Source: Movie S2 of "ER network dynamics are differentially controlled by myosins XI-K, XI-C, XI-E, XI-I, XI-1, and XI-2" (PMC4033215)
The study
The authors transiently express motor-less tail domains of different class XI myosins, intended to act as dominant negatives, in tobacco leaf epidermal cells and measure how the endoplasmic reticulum (ER) remodels.

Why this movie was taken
It is the example for the myosin XI-A tail, one of seven tails compared with cells expressing only the ER marker. A pavement cell near the leaf surface expresses GFP-HDEL (green, ER lumen) and an mRFP-tagged XI-A tail; the mRFP is not shown. Four panels, labelled Original, Tubules, Cisternae and Punctae: Original is the ER alone; the others carry magenta overlays, computed from the recording, marking tubules, cisternae (over 0.3 µm²) or punctae (under 0.3 µm²) that stayed in place for more than about 23 s. Magenta is an analysis mask, not a fluorescent protein. In the first frame the masks appear on black without the ER. Confocal, single optical section; recordings were 50 frames in 80 s, but no clock is printed and playback timing is unsure. Scale bar 10 µm.

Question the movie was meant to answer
How does the ER network move and change shape in a cell expressing the XI-A tail, and which parts, if any, stay in place?

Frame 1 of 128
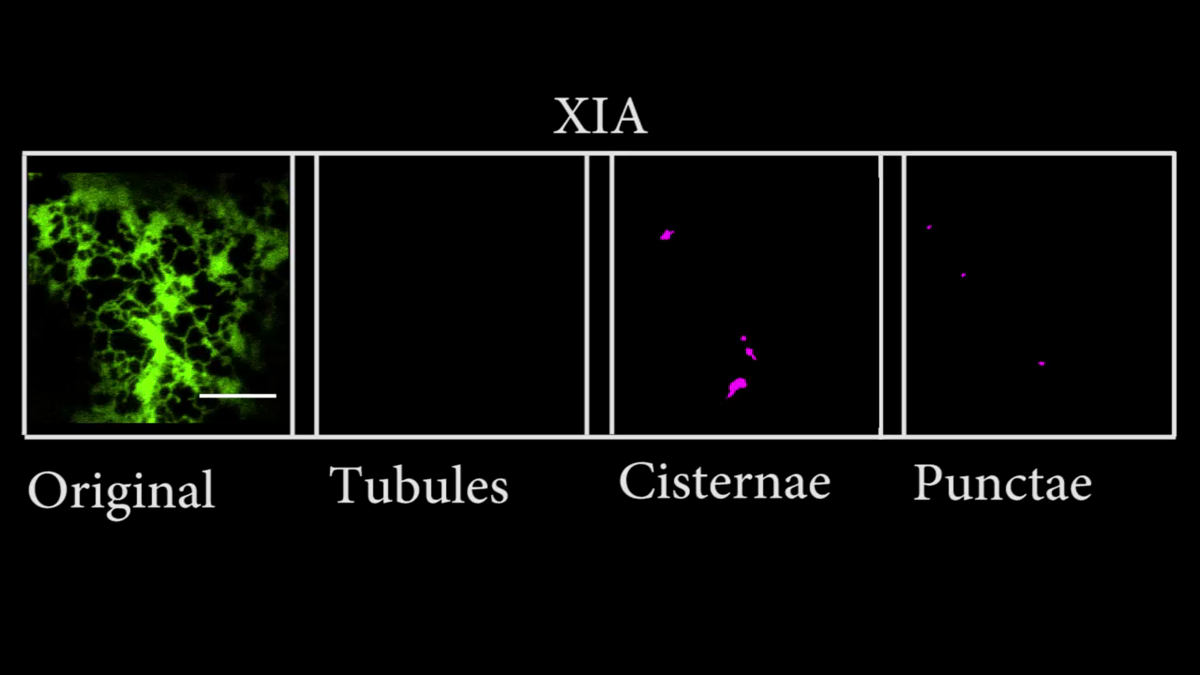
The cortical ER of this pavement cell is a single membrane-bound compartment, held in the thin cytoplasm between plasma membrane and vacuole. GFP-HDEL, retained in the lumen, shows fine tubules joining at mostly three-way junctions into open polygons, along with broader sheet-like cisternae. The thickest ER forms a branching tract through the middle of the network, possibly a sheet-rich region or a cytoplasmic strand where ER would stream. Toward the edges the signal blurs, probably because the ER curves out of the optical section.

In other plant cells, myosin XI motors on actin power much of the tubule growth, sheet-tubule conversion and streaming, while some sites stay put, probably tethered to the plasma membrane. The XI-A tail lacks the motor domain, so it may pair with native myosins or occupy their cargo sites; the movie asks how much movement survives.

One frame cannot show motion, but the persistence masks, drawn from the recording, give a first hint: a few cisternal patches, the largest apparently within the thick tract, and three small punctae are marked as lasting, and no tubule is. If that holds, most of this network remodels within about 23 s around a few fixed sites, despite the tail. Without the control cell, the strength of any inhibition cannot be judged.

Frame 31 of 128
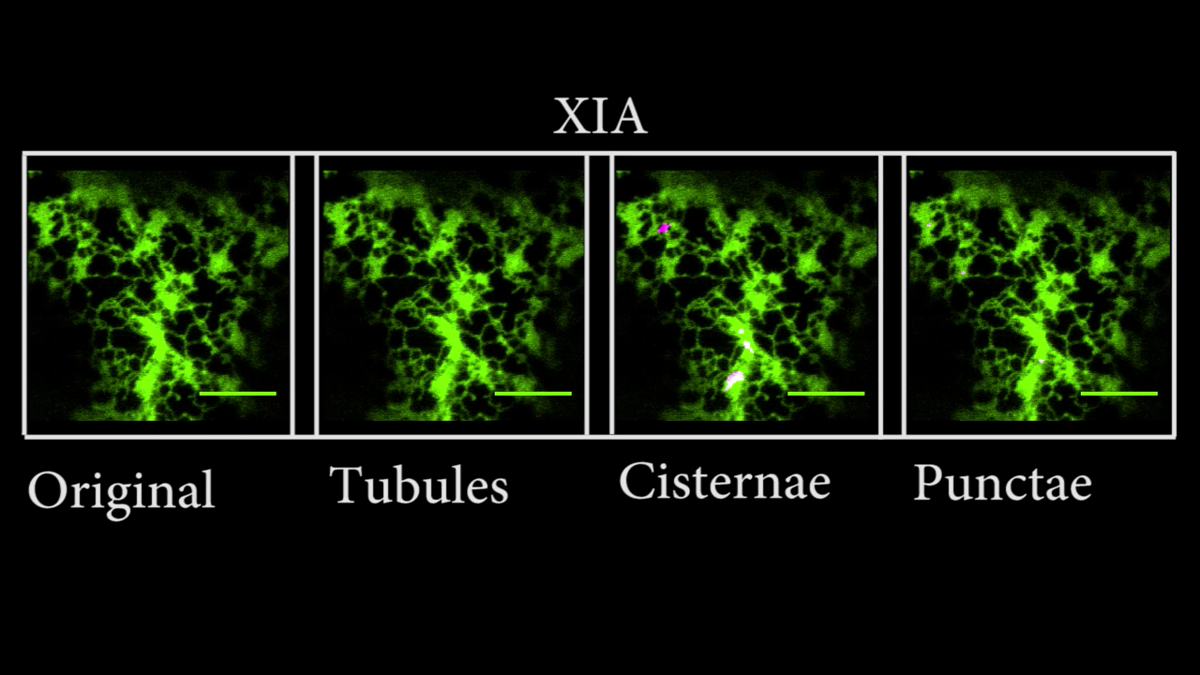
The ER has not yet had a chance to move: this is the same recorded image as the opening, now also shown beneath the masks, so every tubule, polygon and sheet coincides. The stillness is a held picture and says nothing about how strongly the XI-A tail slows remodelling.

With the ER now beneath the masks, the largest persistent cisterna (about 3.5 µm²) does lie inside the thick tract, as suspected, with two smaller ones further along it and a puncta at its margin. The tract may therefore hold anchored membrane, though dense ER could also look persistent simply because lumen keeps refilling the same place. The outlying cisternal mask falls mostly over an open polygon with little GFP-HDEL; since the masks otherwise fit the ER well, a sheet probably reaches that site only after this moment.

A few tubules appear to end blindly inside polygons; in other plant cells such ends often grow or retract, but a single image cannot show whether these do.

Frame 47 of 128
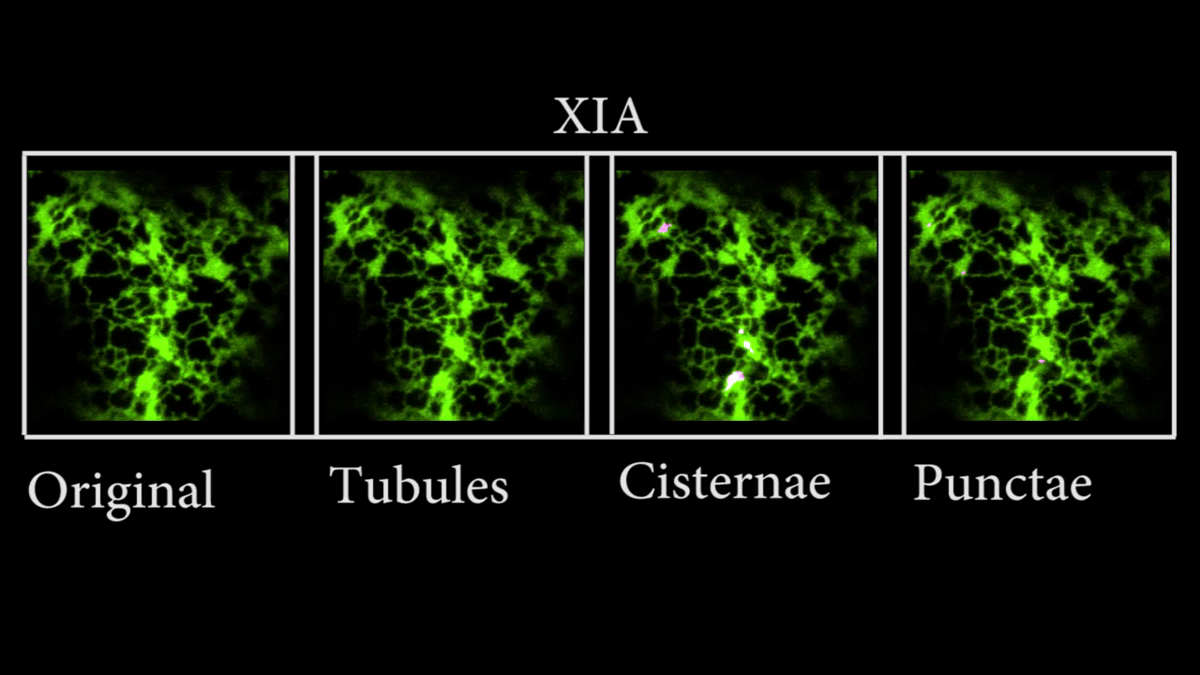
The cortical ER is clearly remodelling now: over about 13 s, judged from the recording rate, membrane moves between sheets and tubules despite the XI-A tail. The broad, forked sheet in the thick tract loses its arm, shrinks to a compact patch and partly separates from the sheet below it, leaving thinner ER between them. Beside it, tubules rearrange into new small polygons. Native myosin activity on actin probably drives much of this, though sheets slipping out of the optical section could add to the apparent shrinkage.

At the outlying cisternal mask, a compact sheet gathers within the first 5–6 s, and GFP-HDEL then covers most of the site for the rest of the interval. The mask therefore marks a sheet that formed after the recording began.

The ER stays at all three marked punctae, dimming briefly at one. One long tubule still meets that puncta while membrane elsewhere reorganises, as expected if the point is anchored, although no tubule is masked as persistent.

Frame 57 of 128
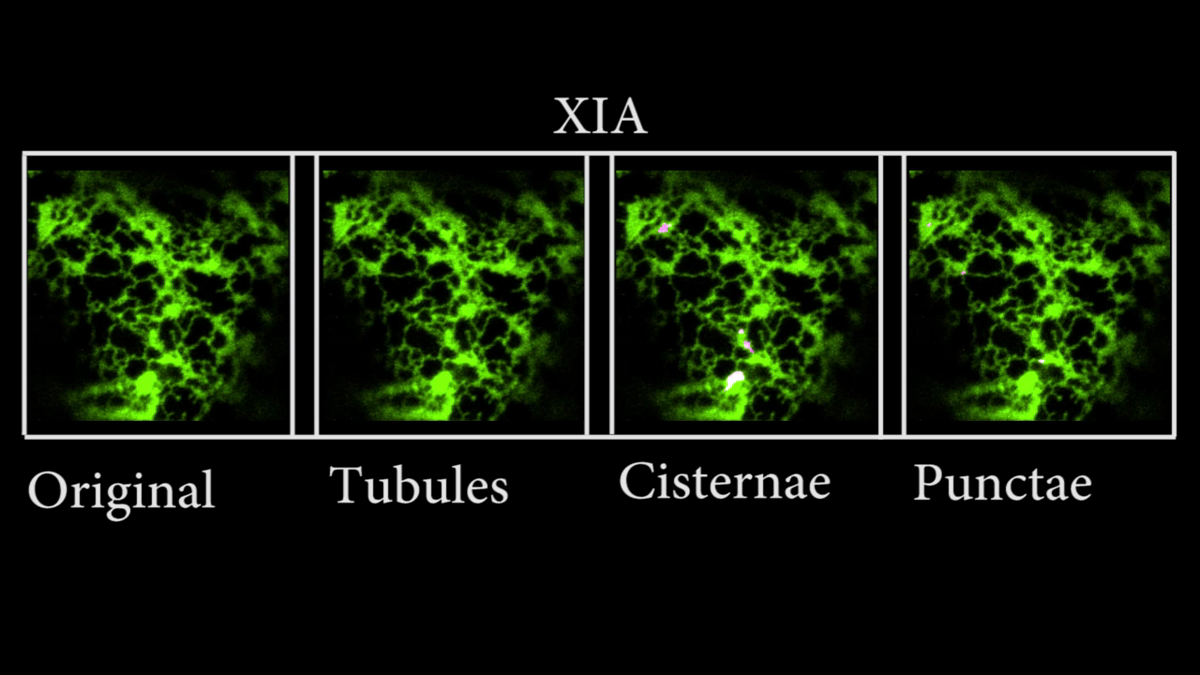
The ER keeps converting sheet into tubules, and the thick tract opens up. Its central sheet first becomes star-shaped, with tubules drawn out from its corners, then late in the interval thins into a branched mesh bordered by rounder polygons. The sheet higher in the tract also breaks into smaller meshes. Actomyosin pulling probably contributes, while membrane tension could round the polygons.

The lowest sheet, under the largest mask, stays put throughout, which favours a stable site there. One smaller masked site in the tract loses about a fifth of its GFP-HDEL as the central sheet thins but remains mostly covered, so ER can hold a site while the sheet around it changes form. A compact, unmasked sheet also lasts midway along the tract.

Late on, blurred, streaky ER spreads sideways from the lowest sheet. This may be ER streaming in, or deeper ER entering the optical section.

The long tubule still meets its puncta although the small sheet at that end shrinks, strengthening the case for an anchor there.

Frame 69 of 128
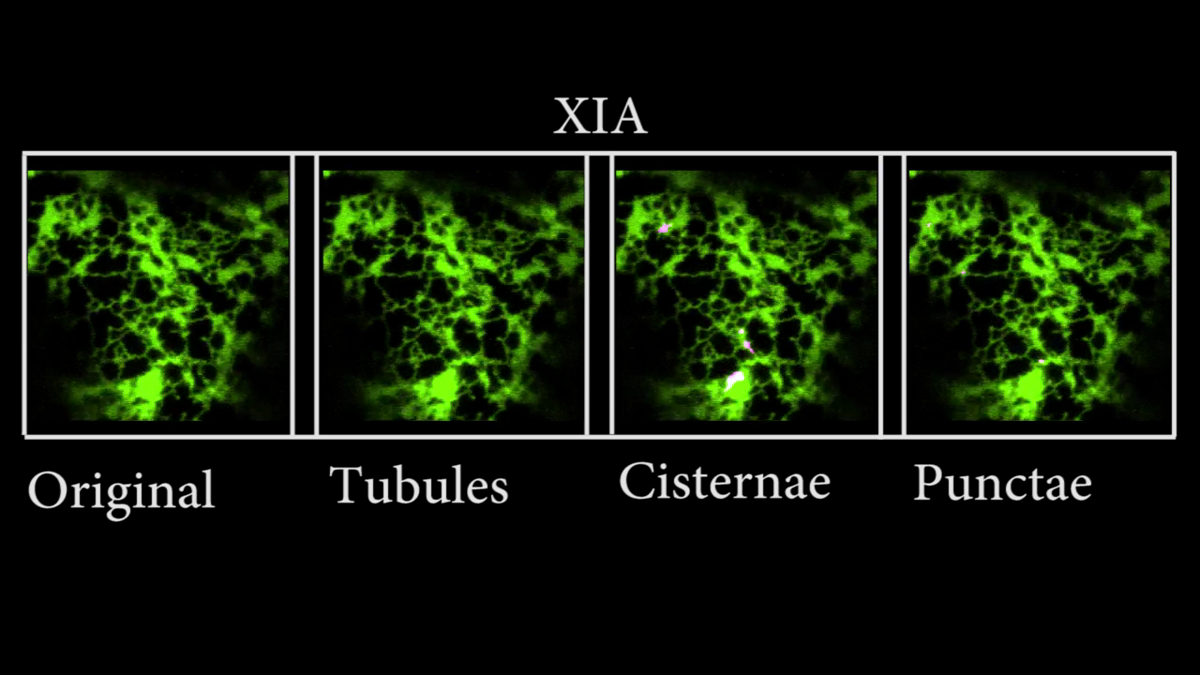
The ER now trades membrane in both directions: some sheets break up into tubules while another grows. The sheet on the tract's right flank first lengthens along a large polygon, then parts from the tract and divides: a compact piece stays close to the tract while the outer piece fades, with tubules between them. The tract beside it becomes fine mesh, and the sheet above is redrawn into oblique bands. This directional stretching fits actomyosin pulling, although drift in focus could contribute.

The compact, unmasked sheet midway along the tract lengthens and shrinks, without vanishing. It is slow to change rather than fixed, and I would not call it an anchor.

The lowest sheet, still under the largest mask, spreads into a broad wedge as the streaks beside it weaken. ER that streamed in may have joined it, or deeper ER may have entered the section. Its core stays put even as its outline changes.

The long tubule keeps its attachment at the puncta. A short tubule projects into the polygon below the dividing sheet with an apparently free end, but closes no new polygon.

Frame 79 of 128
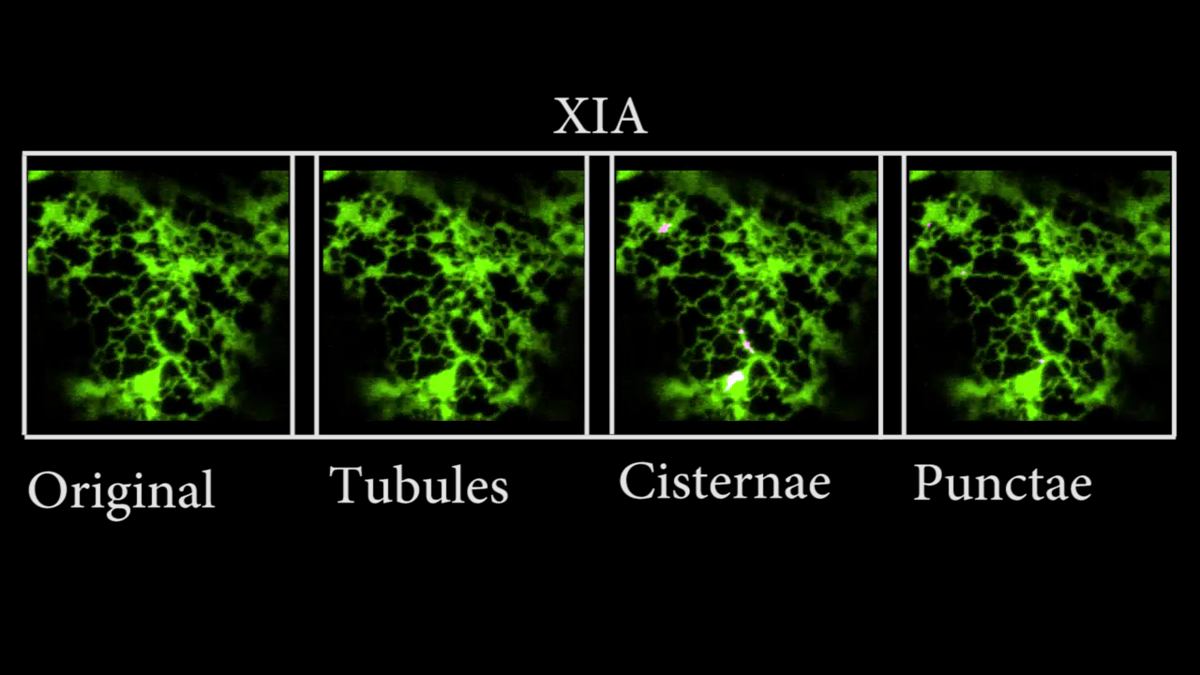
The ER now regathers membrane into a sheet where it had been breaking up. The oblique bands in the upper tract fragment, pass through a fine mesh with a small ring, then converge into a compact, star-shaped sheet with tubules radiating from it. Membrane is thus redistributed within the tract as well as lost from sheets, probably by residual actomyosin pulling along several actin paths, although a shift in focus could add to the sheet.

The lowest sheet narrows, and its broad wedge proves transient, while its core stays under the largest mask. The puncta at its tip becomes the meeting point of thick ER strands, one running up the tract and another down and away from it, as a tethered junction would.

At the outermost puncta, by contrast, GFP-HDEL becomes faint late on, so ER need not remain there throughout. The long tubule still meets its own puncta even though the adjoining sheet has dwindled almost to a node, so that attachment does not depend on a large sheet.

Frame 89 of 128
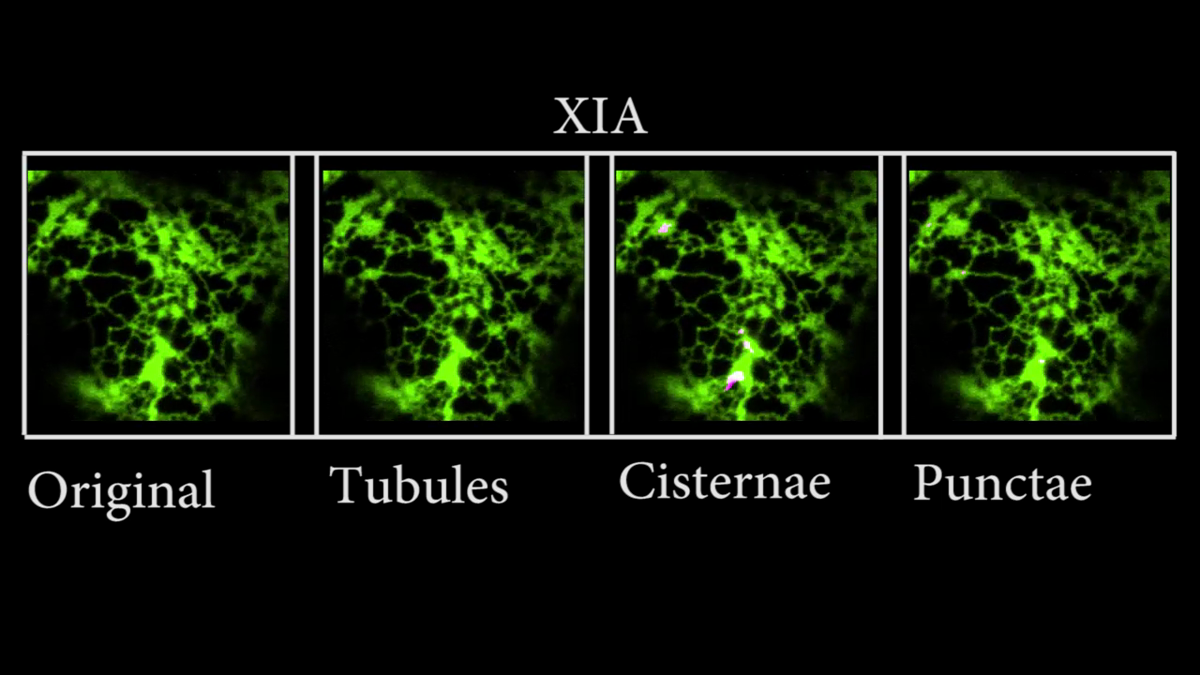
The ER shifts sheet membrane along the tract again. The star-shaped sheet in the upper tract is drawn out into long, nearly parallel strands down the right flank. These soon give way to mesh, and a perforated sheet gathers higher up. Such brief alignment suggests pulling or streaming along actin bundles, probably by native myosin, although deeper ER crossing the section could contribute.

The lowest sheet extends up the tract while its base narrows to a stalk. It now engulfs the puncta that was at its tip, and the thick strand leading down and outward from there thins, so that strand was transient though ER remains at the point. The sheet also covers the smaller masked sites above more fully. The largest mask stays almost completely filled until the last frame, when roughly a third of it dims as the sheet's edge shifts, so the site is still held while the sheet over it changes shape.

ER signal returns at the outermost puncta, so its dimming was temporary. The long tubule still meets its own puncta.

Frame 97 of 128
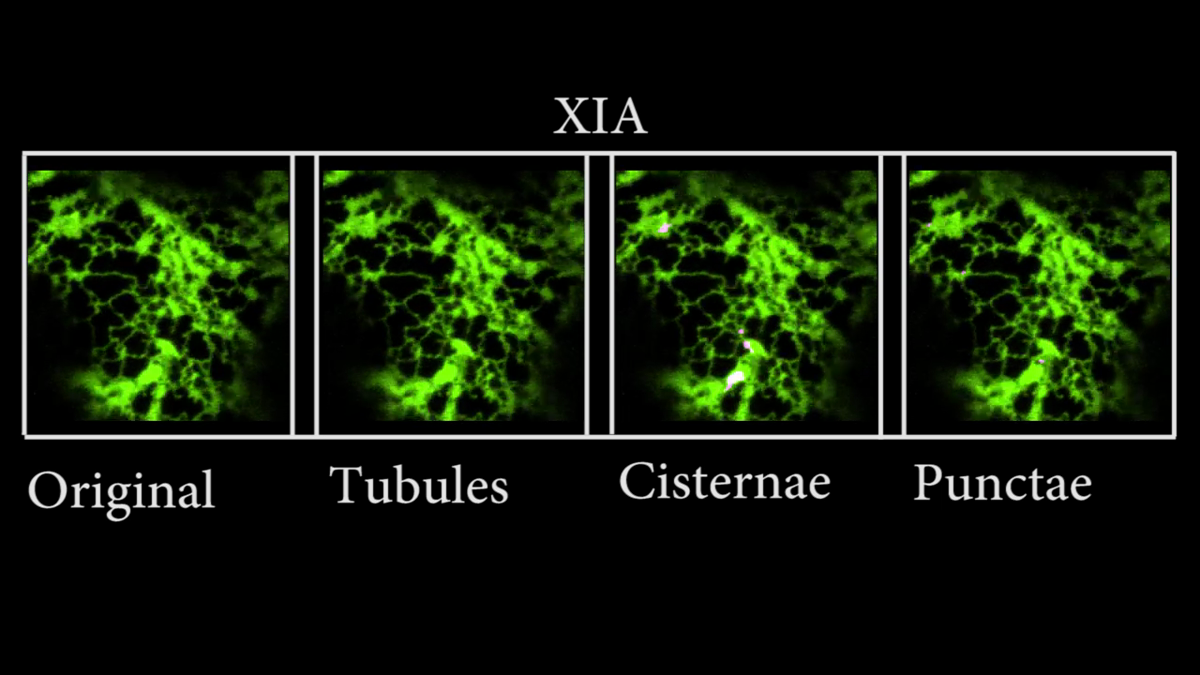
The ER splits its lowest sheet while drawing the upper tract into a longer, more continuous band. The lowest sheet first thins toward its tip, then nearly separates into a compact cap and a lower lobe, and the lobe merges with ER that has brightened beside it. The stalk below it thickens again within about 2 s of nearly vanishing. GFP-HDEL covers the whole largest masked site again, so its dimming was brief: the site has been held almost continuously while the sheet over it was reshaped. The puncta the sheet had engulfed now lies by the thin gap under the cap with somewhat weaker signal, but ER is still there.

Higher up, the perforated sheet lengthens into roughly parallel strands, and a thick oblique band joins it from the cell's upper periphery. Alignment has returned after giving way to mesh, which suggests repeated pulling along actin bundles, probably by native myosin. Deeper ER entering the section could also contribute.

The long tubule still meets its puncta, consistent with a local anchor while both neighbouring sheets and tubules are reorganised.

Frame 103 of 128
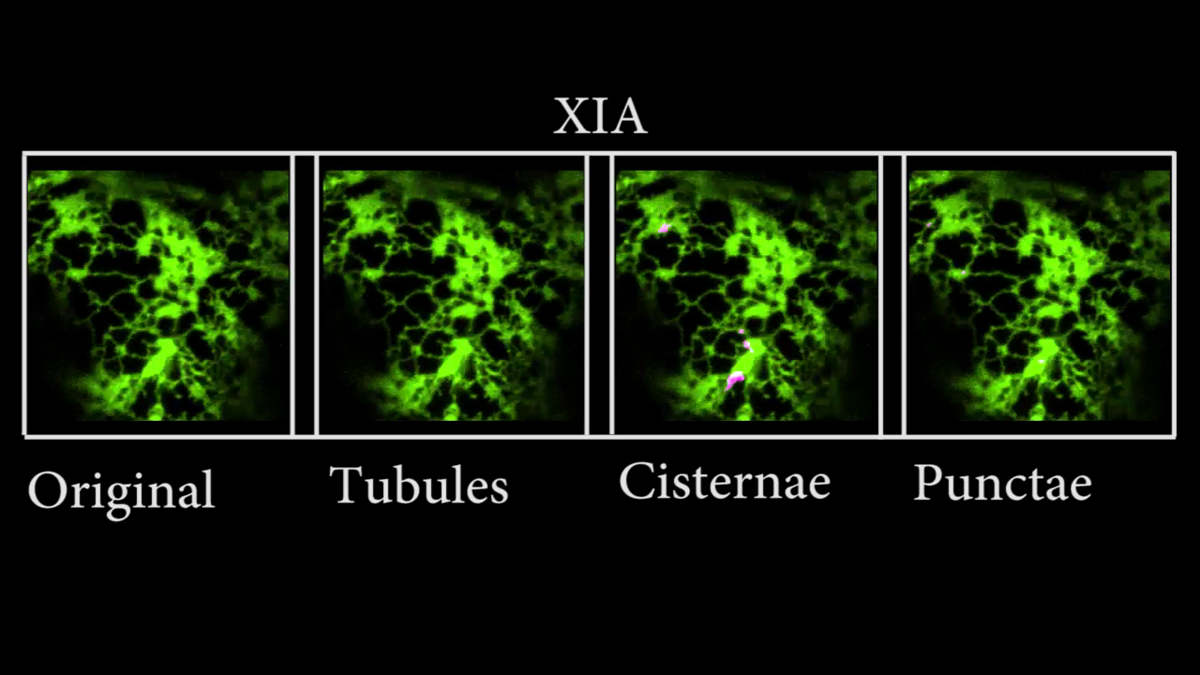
The ER reverses the near-split of its lowest sheet. The cap and lower lobe rejoin into one oblique band, which then draws together into a compact wedge as its lower end thins and the thick strand beneath it shortens. The split noted before was therefore a passing constriction. The wedge again covers the puncta that lay by the gap. The largest mask, well filled for nearly all of the preceding minute, now loses bright GFP-HDEL from about half its area, the first clear retreat of the sheet from this site. Tubules beside the wedge become a loose fan converging on it, as if pulled along diverging actin paths, probably by native myosin.

In the upper tract, the oblique band and aligned strands break into mesh and then condense into a broad, perforated sheet. Below it, a node grows into a small sheet as the surrounding mesh opens into polygons. Membrane is probably being regathered locally, although a focus shift could contribute.

The long tubule still meets its puncta, so that contact outlasts another round of sheet remodelling.

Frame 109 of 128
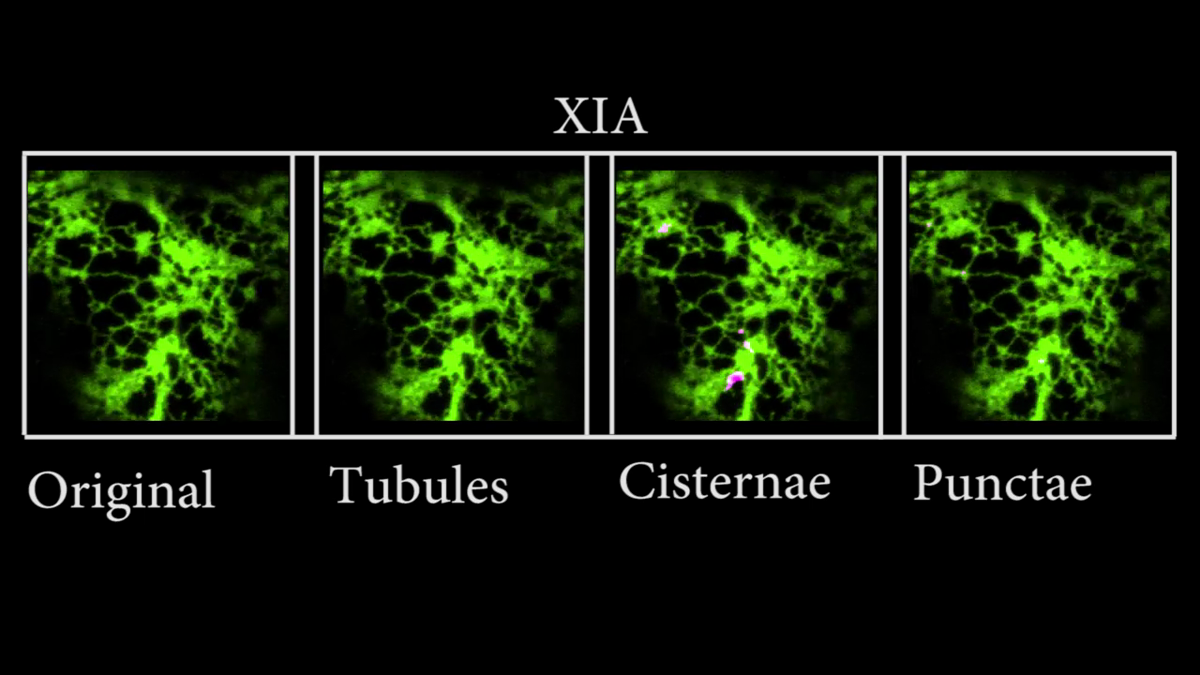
The ER rebuilds a thick connection below its lowest sheet. The short ER stub beneath the wedge first brightens and extends toward it, while the wedge draws into a hook around a small opening; the two then join into one continuous strand. An earlier strand here proved transient, so this path is probably reused, as expected if membrane runs along a lasting actin bundle driven by residual myosin. Deeper ER entering the section could also contribute. The wedge still covers its puncta, whereas the largest mask now lies along the new strand's flank and is only partly filled.

In the upper tract, the perforated sheet is drawn into an oblique band toward the cell's upper periphery, breaks into mesh, then regathers as a compact sheet with spiky tubules on its far flank, leaving a small sheet behind.

The small mid-tract sheet stays in place. The node at the long tubule's puncta thins, yet the tubule still meets it, again suggesting that contact does not depend on sheet membrane.

